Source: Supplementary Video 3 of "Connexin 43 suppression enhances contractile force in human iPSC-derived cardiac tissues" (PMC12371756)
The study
The authors make cardiac tissues from human iPSC-derived cardiomyocytes (line 201B7, drug-purified, seeded on fibrin gel) and use AAV6 vectors to raise or lower GJA1, the gene for the gap junction protein connexin 43. They then measure contractile force and how well the cells act together.

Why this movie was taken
It is the control recording of a pair. The cells received AAV6 carrying a scrambled shRNA; the companion movie shows cells given shRNA against GJA1. Green is the calcium sensor GCaMP, also delivered by AAV6, which is brighter when intracellular calcium rises. The paper's stained tissues from these shRNA groups also have a GFP channel, so whether some steady green comes from a vector reporter is unsure. Single panel, 640 by 480 pixels, 302 frames, imaged on day 42 from the start of differentiation. No pacing or drug is mentioned for this recording. Frame interval and scale are not given.

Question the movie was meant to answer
How does intracellular calcium behave over time in control cardiomyocytes, and how does its timing compare between neighbouring cells?

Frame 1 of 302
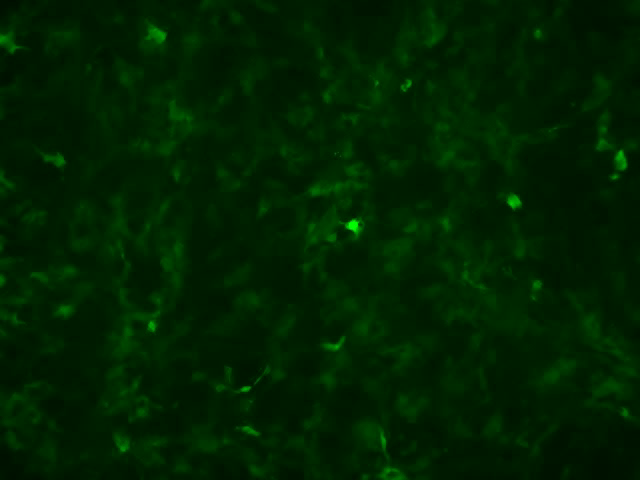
The tissue is a sheet of human iPSC-derived cardiomyocytes, grown on fibrin and purified by drug selection. In such cells an action potential normally opens L-type calcium channels, and the small calcium influx triggers a larger release from the sarcoplasmic reticulum through ryanodine receptors. Calcium binds troponin C and the cell contracts, then SERCA and the sodium-calcium exchanger clear it. Connexin 43 gap junctions pass depolarising current between neighbours, so one spontaneously firing region can recruit the rest. With scrambled shRNA, GJA1 should be intact, and the test is whether GCaMP rises in neighbouring cells together, in sequence or independently.

At this moment most of the tissue is probably at low calcium, between beats: GCaMP is faint and patchy across a blurred, crowded layer, with no region standing out as an active front. One frame cannot prove that, because the patchiness may equally reflect uneven AAV6 uptake and cells lying at different depths. A few scattered compact or branched cells are far brighter than their surroundings. They may carry more sensor or a steady GFP reporter, or be calcium-loaded, damaged cells, and some may be residual non-myocytes. Whether they change with the dim majority will help separate these possibilities.

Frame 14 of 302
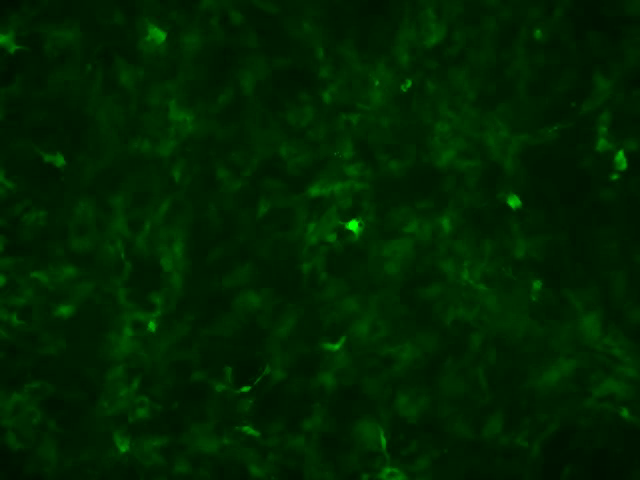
The tissue rests through frame 13 and then, at frame 14, takes its first step out of rest. Up to 13, GCaMP neither rises nor spreads in any group of cells, the dim layer keeps its patchy pattern, and the cells hold their positions. The sheet is therefore between beats, with cytosolic calcium low, probably held there by SERCA and sodium-calcium exchange while the membrane stays below threshold. The unchanging patchiness is probably mostly uneven sensor expression and cell depth, and not cells caught at different phases of a transient.

At frame 14 the mean GCaMP signal is about 7% higher, far more than the resting flicker, and nearly every part of the dim layer shares the gain. Calcium entry and sarcoplasmic reticulum release have probably just begun to exceed removal, though a single small step cannot show how far the rise will go. No patch is clearly ahead of its neighbours.

The scattered bright cells are steady so far, which does not yet separate high sensor or reporter content from sustained calcium loading. Without a frame interval the length of the pause is unknown.

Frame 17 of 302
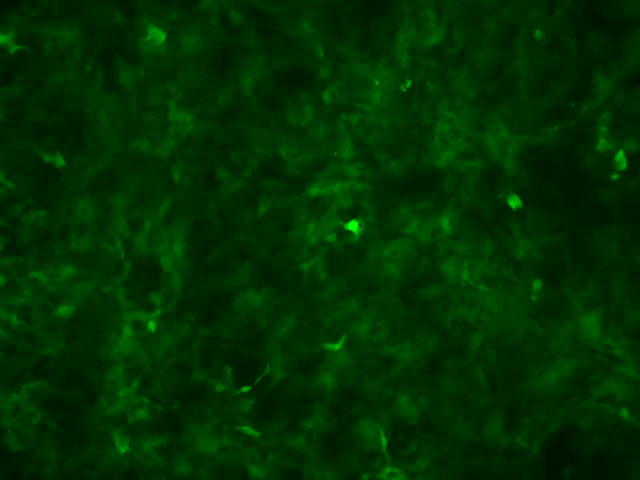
The sheet has begun a calcium transient, with cardiomyocytes across the whole field taking part. GCaMP keeps rising at frames 15 and 16 and jumps again at 17, to about 40% above rest, in the dim layer on all sides at once. No region clearly leads and no front crosses the field: patches start to rise within about a frame of each other. Probably an action potential has swept through in that time, opening L-type channels and triggering sarcoplasmic reticulum release nearly together. That fits good electrical coupling with GJA1 intact, but this rise alone does not show that connexin 43 is responsible, and out-of-focus light or video compression could blend small delays between neighbours.

Contraction begins almost with the calcium. By 16 to 17 compact cells are displaced by a few percent of their own width, in different directions in different parts of the sheet. Drift of the whole field would move them all the same way, so the myocytes are probably starting to pull on the tissue.

The scattered bright cells gain little relative to their own signal while their surroundings rise, which argues against a simple lamp change. They may hold steady reporter or not share the beat, though the brightest one has a saturated core.

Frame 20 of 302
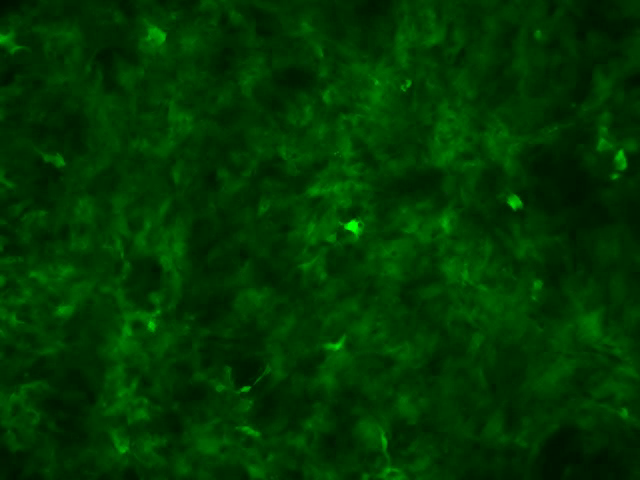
The calcium transient is still building: cardiomyocytes across the sheet keep gaining cytosolic calcium, so release from the sarcoplasmic reticulum plus entry still outpaces removal by SERCA and the sodium-calcium exchanger. The GCaMP gain over rest grows by more than half between frames 17 and 20, with the same cell pattern brightening in place. Neighbouring patches rise together and none has begun to fall, so the cells share the rising phase as well as its start.

The rise now spans about seven frames, probably longer than the action potential took to spread. In other work, iPSC-derived cardiomyocytes lack T-tubules, so calcium reaches the cell centre about 100 ms after the periphery (PMC5808345), and GCaMP itself responds slowly; either could stretch the rise and mask short delays between neighbours.

The darkest gaps stay comparatively dim, probably because they hold few cells or little sensor. The tissue displacement seen at 17 keeps growing beside the calcium signal, up to about 5% of a compact cell's width, so the sheet is contracting, though by very small amounts. The scattered bright cells are carried along and gain little in proportion to their own signal.

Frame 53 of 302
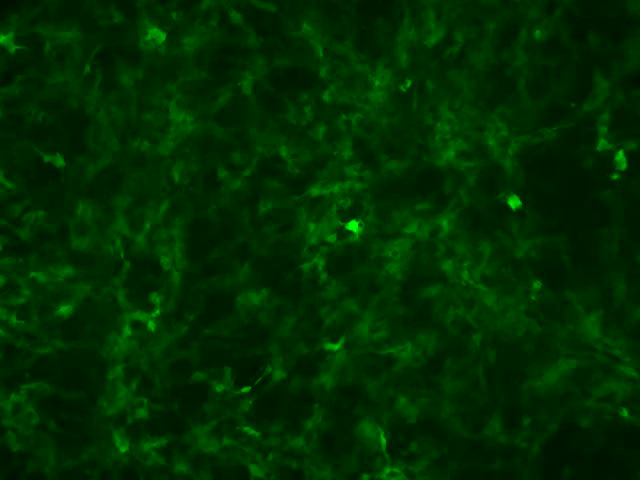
The cardiomyocytes pass the peak of the calcium transient and clear it in two phases. GCaMP peaks at about frames 26 to 28, then declines slowly to about 46, and only then falls quickly, reaching half of its peak gain by about 50. During the slow phase continuing calcium entry or release probably nearly matches removal. The later fast fall may follow repolarisation, when L-type entry has ended and SERCA and the sodium-calcium exchanger dominate; in other work the calcium transient of these cells outlasts the action potential (PMC6078349). GCaMP cannot show voltage, and a sensor near its ceiling could also flatten the top.

The fall is less uniform than the rise. Patches reach half recovery over about ten frames, against about two for the half rise, and many sharply outlined cells stay bright after the diffuse layer dims. They may clear calcium more slowly or hold more sensor, but fading haze also raises their contrast. Neighbours can therefore share one trigger yet recover at different apparent rates.

The tissue stays displaced through the plateau, by several percent of a cell width, and moves back as calcium falls. One compact bright cell behaves differently: its signal keeps climbing while its neighbours decline, to a maximum around 44 to 53, a late, slow response.

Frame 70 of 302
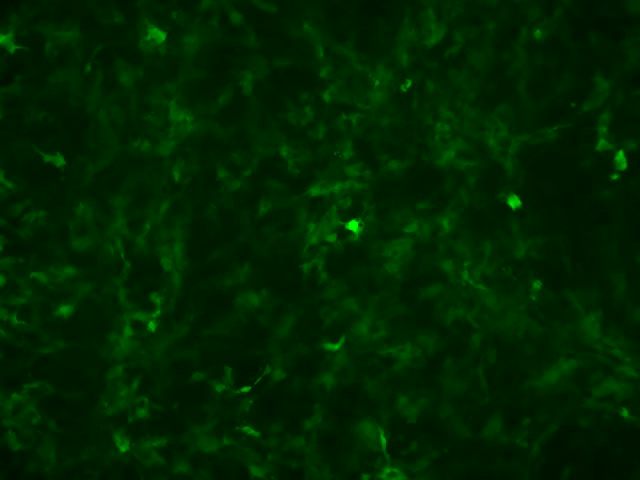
The cardiomyocytes keep clearing calcium, and the sheet is returning toward rest. GCaMP falls across all regions from frame 53 to about 61, then more slowly to 70. A slowing fall is expected when SERCA and the sodium-calcium exchanger have less cytosolic calcium left to remove, though slow GCaMP unbinding would also lengthen this tail. No group of cells rises again, so the sheet shows no early second beat or local after-release here.

The tissue relaxes in step: most displaced cells are back close to their resting positions by 61 to 70. Several sharply outlined cells that outlasted the haze at frame 53 have now dimmed too. These were therefore cycling cardiomyocytes, and their late fall fits somewhat slower clearance or more sensor, as well as the loss of surrounding haze.

Most compact bright cells change little beyond the haze around them, which favours a steady reporter or lasting calcium load; only the brightest is visibly saturated. The late-responding one has started down but is still well above its resting level, after its displacement has largely gone, so movement alone does not explain its brightness. It may be a poorly coupled or non-myocyte cell, or one that buffers calcium with much sensor.

Neighbours otherwise decline over the same period with no travelling edge, so recovery remains broadly shared.

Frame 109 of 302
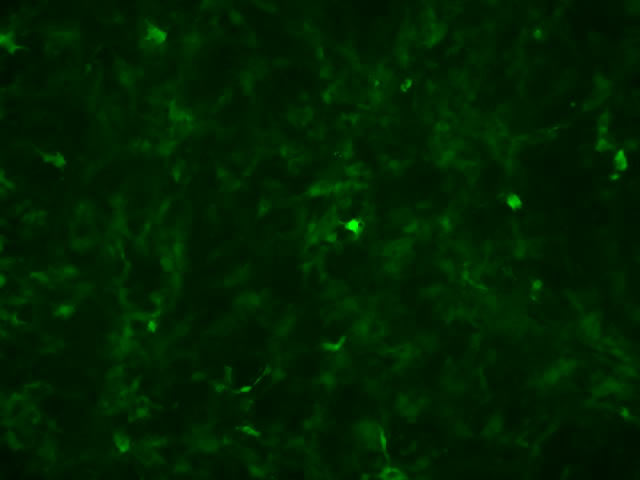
The sheet finishes clearing calcium and settles into rest between beats. GCaMP keeps falling from frame 70, ever more slowly: it has lost about 95% of its peak gain by 80 and is back at the level before the beat near 103. Removal and leak of calcium are probably close to balanced by then. The long tail fits the end of SERCA and sodium-calcium exchanger clearance, with slow GCaMP unbinding and perhaps some bleaching adding to it. The late-responding compact cell fades over the same stretch but is still slightly above its own rest at 109, so its calcium or its sensor recovers much more slowly than its neighbours.

No cell or patch visibly fires alone during this pause. In weakly coupled cultures, spontaneously active cells can beat out of step, so this shared silence fits a sheet in which neighbours hold each other's membrane potential through gap junctions. It is not proof, because the cells may simply have low automaticity at this stage.

About 95 frames have passed since the upstroke at frame 14 without a second beat. The membrane may be drifting slowly toward threshold, as in other spontaneously beating iPSC-derived cardiomyocytes, but GCaMP cannot show that.

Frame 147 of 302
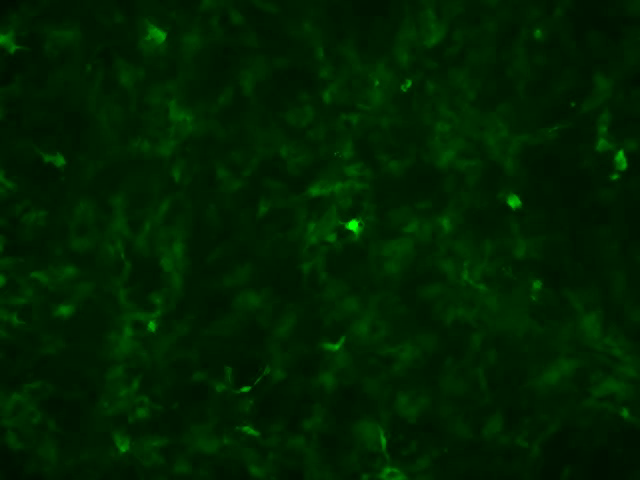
The sheet rests until frame 146 and then begins to leave rest at 147. From 109 to 146, GCaMP in the dim cardiomyocyte layer keeps its pattern and drifts down only very slowly, by under 3%. Cytosolic calcium therefore sits near a steady diastolic level, with SERCA and sodium-calcium exchange probably balancing leak; the drift may be a last trace of clearance, slow GCaMP unbinding or mild bleaching.

No cell or patch visibly fires alone and no calcium wave spreads between neighbours, although very small or brief releases could be lost in the haze or in video compression. This longer silence argues against frequent spontaneous release from overloaded stores, and it extends the shared pause without showing whether coupling or low automaticity maintains it.

At 147 the mean signal steps up by about 4%, small but far beyond resting flicker, and shared by most of the field. That resembles the first step at frame 14, 133 frames earlier, and probably marks the start of a second release, though one step cannot show its size. The quiet phase was about as long as the transient itself, leaving cells time to recover fully first.

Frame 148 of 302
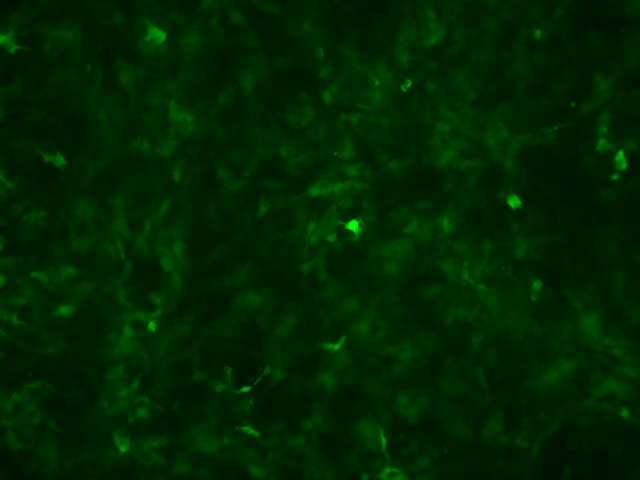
The sheet is in the first frames of a second calcium transient. From frame 147 to 148 the mean GCaMP signal rises by about 9%, more than double the step before it, and essentially every part of the dim cardiomyocyte layer gains while none falls. Two growing steps in a row are well beyond resting flicker, so calcium entry and sarcoplasmic reticulum release are probably exceeding removal again. The compact bright cells change little in proportion.

The onset lies about 133 frames after the first, and its broad start repeats the near-simultaneous recruitment seen from frame 14. No leading patch or travelling front is visible, so neither a pacemaker site nor a delay between neighbours can be identified. Displacement of the tissue is at most just detectable, as expected when contraction follows the calcium rise.

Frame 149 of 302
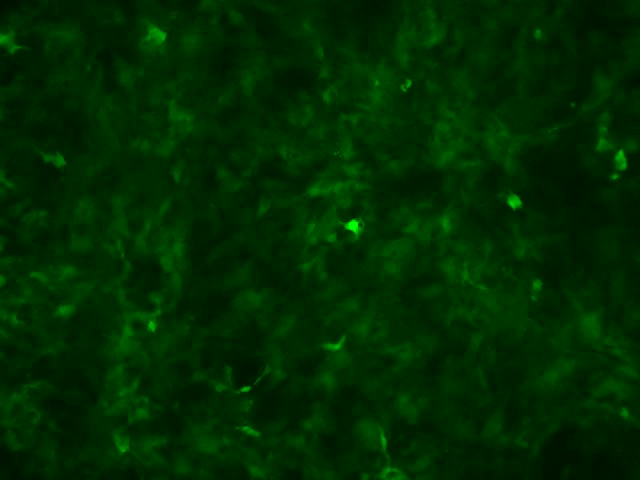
The second calcium transient is now firing strongly, and frames 147 and 148 were its first steps. At 149 GCaMP makes its largest jump so far, throughout the dim cardiomyocyte layer, while the compact bright cells change little in proportion. Calcium entry and sarcoplasmic reticulum release have clearly overtaken removal, probably after a new action potential crossed the tissue.

Neighbouring patches begin to rise within about a frame of one another, with no leading region or moving front, as at frames 14 to 17. This repeat strengthens the case that the cells are recruited as one unit, as expected with intact gap junction coupling, although delays shorter than a frame, or blended by haze and video compression, remain possible.

The two onsets lie about 133 frames apart. With no pacing mentioned, a spontaneous pacemaker region, perhaps outside the field, probably sets this interval, but one interval cannot show whether the rhythm is regular. Compact cells are already shifting slightly, in the same directions as in the first beat, so contraction is starting again.

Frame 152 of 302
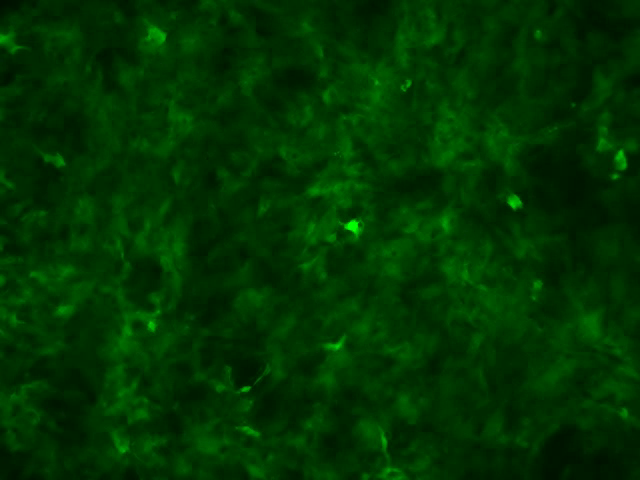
The second calcium transient keeps building: cardiomyocytes across the sheet gain cytosolic calcium from frame 149 to 152, so sarcoplasmic reticulum release and entry still exceed removal. GCaMP climbs strongly in the same patches that rose in the first beat, and none has begun to fall. Counting from the onset at 147, the rise already spans six frames and has reached nearly the same height as the first beat at that age. That similarity suggests the long pause let the stores and calcium channels recover, although the peak is needed to compare beat size.

Neighbouring patches rise together with no front, even where the gain is largest, so that area probably holds more responsive cells or more sensor rather than leading. Small round dark spots inside some brightening patches may be nuclei, from which GCaMP can be excluded.

The compact bright cells again change little in proportion, as in the first rise. They and the tissue around them are displaced by a few percent of a cell width, so the sheet is shortening locally as calcium climbs.

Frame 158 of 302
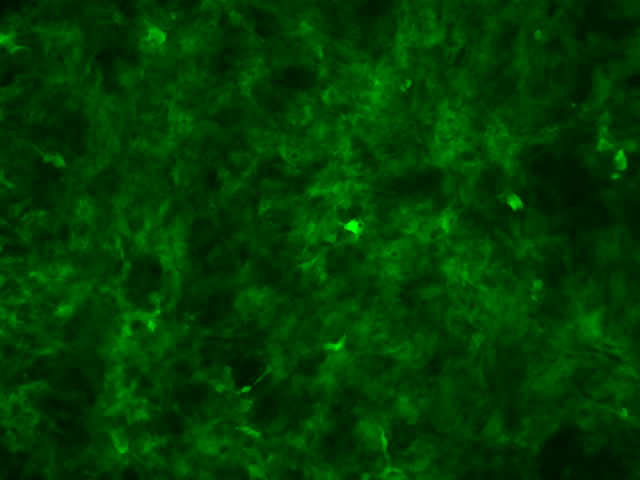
The cardiomyocytes are nearing the top of the second calcium transient. GCaMP still rises from frame 152 to 158, in shrinking steps and across the whole sheet, and no patch has clearly begun to fall. Sarcoplasmic reticulum release and calcium entry therefore probably still slightly exceed removal by SERCA and the sodium-calcium exchanger, although slow calcium binding by GCaMP could carry the signal upward after release has begun to wane.

Frame 158 is 11 frames after onset, and the first beat peaked 12 to 14 frames after its own. The two beats thus follow a similar time course so far, with nearly the same gain over rest, as expected if the long rest restored the stores and channels.

Neighbouring cells gain signal together, differing much more in amount than in timing, which fits uneven sensor content or depth within a shared beat. Displacement has grown with the signal to several percent of a cell width and repeats the first beat's local directions. This is real but tiny contraction, so the attached sheet probably works almost isometrically.

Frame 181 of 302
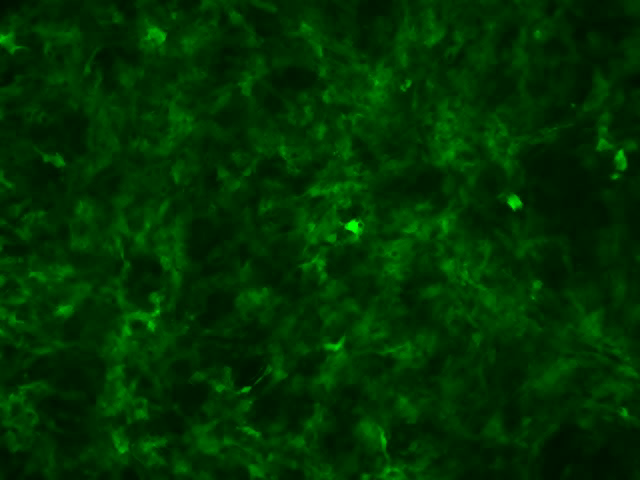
The cardiomyocytes pass the peak of the second calcium transient and move into clearance. GCaMP peaks at about frames 160 to 161, declines slowly to about 178, then starts a much faster fall by 181 across the sheet, so SERCA and the sodium-calcium exchanger now clearly outpace release and entry. Peak timing, the slow shoulder and the later fast phase repeat the first beat, and the peak gain matches it within about 1%. Release and removal therefore repeat reproducibly after the long rest.

The pattern of recovery repeats too: the diffuse layer loses signal while sharply outlined cells, with dark, nucleus-like centres in some, stand out more. The places that were late to recover in the first beat are late again, which suggests a fixed property of those cells or of their depth, such as slower clearance, more sensor or less haze. Neighbours still decline over the same period with no travelling edge.

The tissue stays displaced through the shoulder and has only begun to move back by 181. Most compact bright cells change little beyond the haze, but the late responder of the first beat is again brightening while its neighbours dim.

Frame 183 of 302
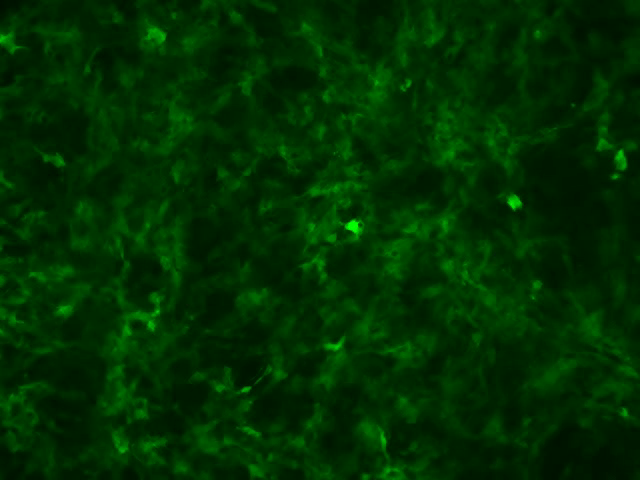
The cardiomyocytes are in the fast phase of clearing calcium from the second beat, with SERCA and the sodium-calcium exchanger removing much more than is released or enters. From frame 181 to 183 GCaMP loses more than a tenth of the beat's peak gain, in the diffuse layer and in outlined cells on all sides, far beyond resting flicker. The sheet passes half recovery here.

It is now 36 frames past onset, the age at which the first beat also reached half recovery. Patches that differ in brightness dim together with no travelling edge, so recovery again looks broadly shared, though two frames are too few to compare clearance rates between neighbours. No patch of the beating layer rises against the trend. The displaced tissue is also moving back slightly, so relaxation accompanies the calcium fall.

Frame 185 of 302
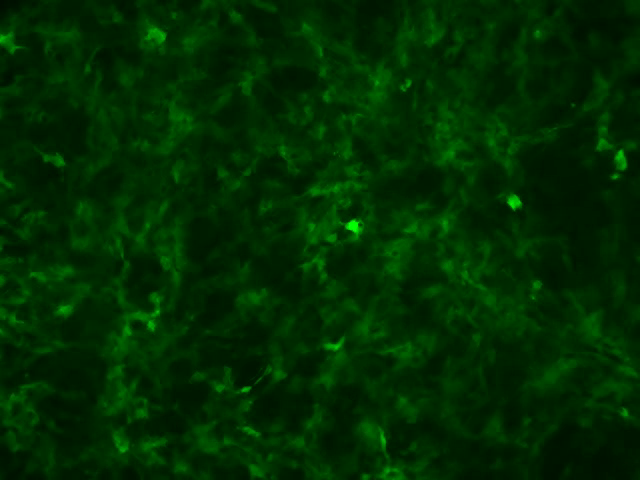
The cardiomyocytes are still clearing calcium quickly from the second beat, and nothing new begins. GCaMP loses another tenth or so of the beat's peak gain from frame 183 to 185, in the diffuse layer and in outlined cells alike. SERCA and the sodium-calcium exchanger probably far outpace any remaining release, with slow GCaMP unbinding smoothing the fall.

At 38 frames after onset, the sheet remains in the same phase as the first beat at that age. No patch drops clearly ahead of its neighbours or rebounds, so the cells show no visible after-release or out-of-step recovery here. Displaced cells move further back toward their resting positions, so the tissue relaxes as calcium falls. Most compact bright cells change little beyond the haze; the late-responding one is near its maximum just as its neighbours are more than half recovered.

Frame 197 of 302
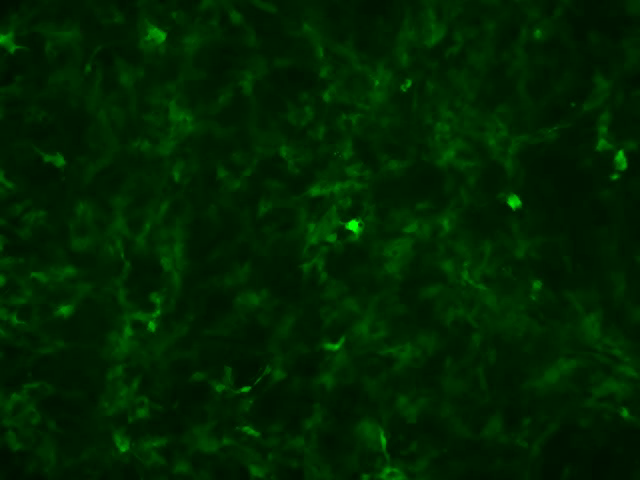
The cardiomyocytes bring most of the second calcium transient to an end. From frame 185 to 197, GCaMP falls clearly across the whole sheet. Most of the loss comes by about frame 193, and the last steps are smaller. Such slowing is expected as SERCA and the sodium-calcium exchanger run out of excess cytosolic calcium, with slow GCaMP unbinding adding a tail.

The sheet is now 50 frames past onset, and the first beat's fall slowed at a similar age. Removal therefore probably works at a similar rate in both beats.

Diffuse patches and many outlined cells dim together, with no travelling edge and no cell of the beating layer rising against the trend, so recovery stays shared. The late-responding compact cell has only begun to fade, and the other compact bright cells change little beside them, so a lamp change is again unlikely. Most displaced cells are nearly back at their resting positions by 197, so relaxation closely follows the fall in calcium.

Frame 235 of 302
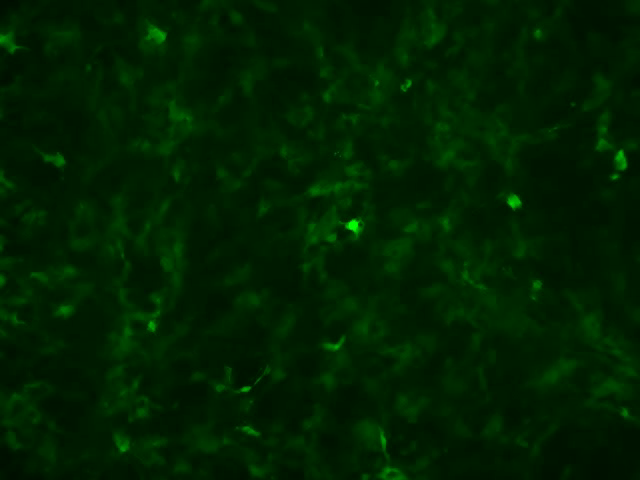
The sheet finishes clearing its second calcium transient and settles back to rest. GCaMP loses a little more from frame 197 to about 216, in the diffuse layer and in several outlined cells on all sides, then drifts down only slowly to 235. Removal by SERCA and the sodium-calcium exchanger has probably come close to balance with leak again.

The signal has lost about 95% of its peak gain roughly 65 to 70 frames after onset, as in the first beat, so the whole cycle of release and clearance repeats on much the same schedule. The dim layer also returns to a similar resting level and pattern, which argues against calcium building up from one beat to the next. The late-responding compact cell again fades far more slowly than its neighbours and is still somewhat above its own rest at 235.

No cell or patch visibly fires out of turn during this second pause, so the shared silence recurs, though low automaticity remains an alternative to coupling. If the 133-frame interval holds, the next beat should begin near frame 280, a first test of whether the rhythm is regular.

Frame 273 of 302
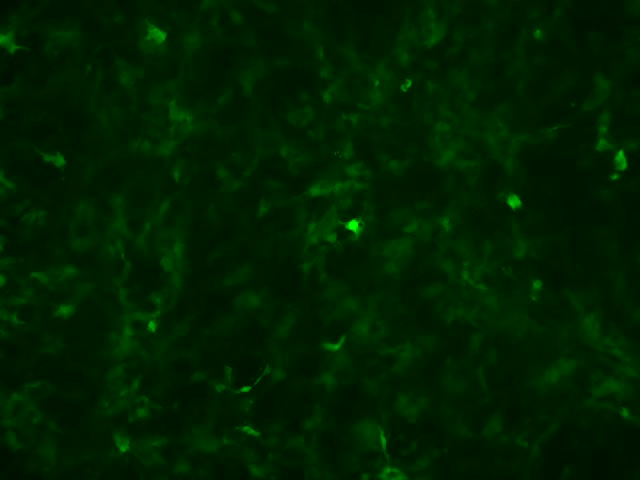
The sheet stays at rest, with cytosolic calcium held at a low diastolic level. From frame 235 to 273, GCaMP in the dim cardiomyocyte layer keeps its pattern and drifts down by about 3%, which could be a last trace of clearance, slow GCaMP unbinding or mild bleaching. SERCA and the sodium-calcium exchanger probably balance leak, as in the first pause.

No cell or patch visibly fires alone and no local wave spreads, so the shared silence has now lasted through most of two pauses. That again fits neighbours tied together electrically, or a sheet with few independently active cells.

About 126 frames have passed since the onset at 147. The second interval is therefore not much shorter than the first, which already argues against strongly premature beats, but regularity remains untested until the next upstroke, expected near frame 280. GCaMP shows no gradual calcium rise ahead of it, although a slow membrane drift toward threshold would be invisible here.

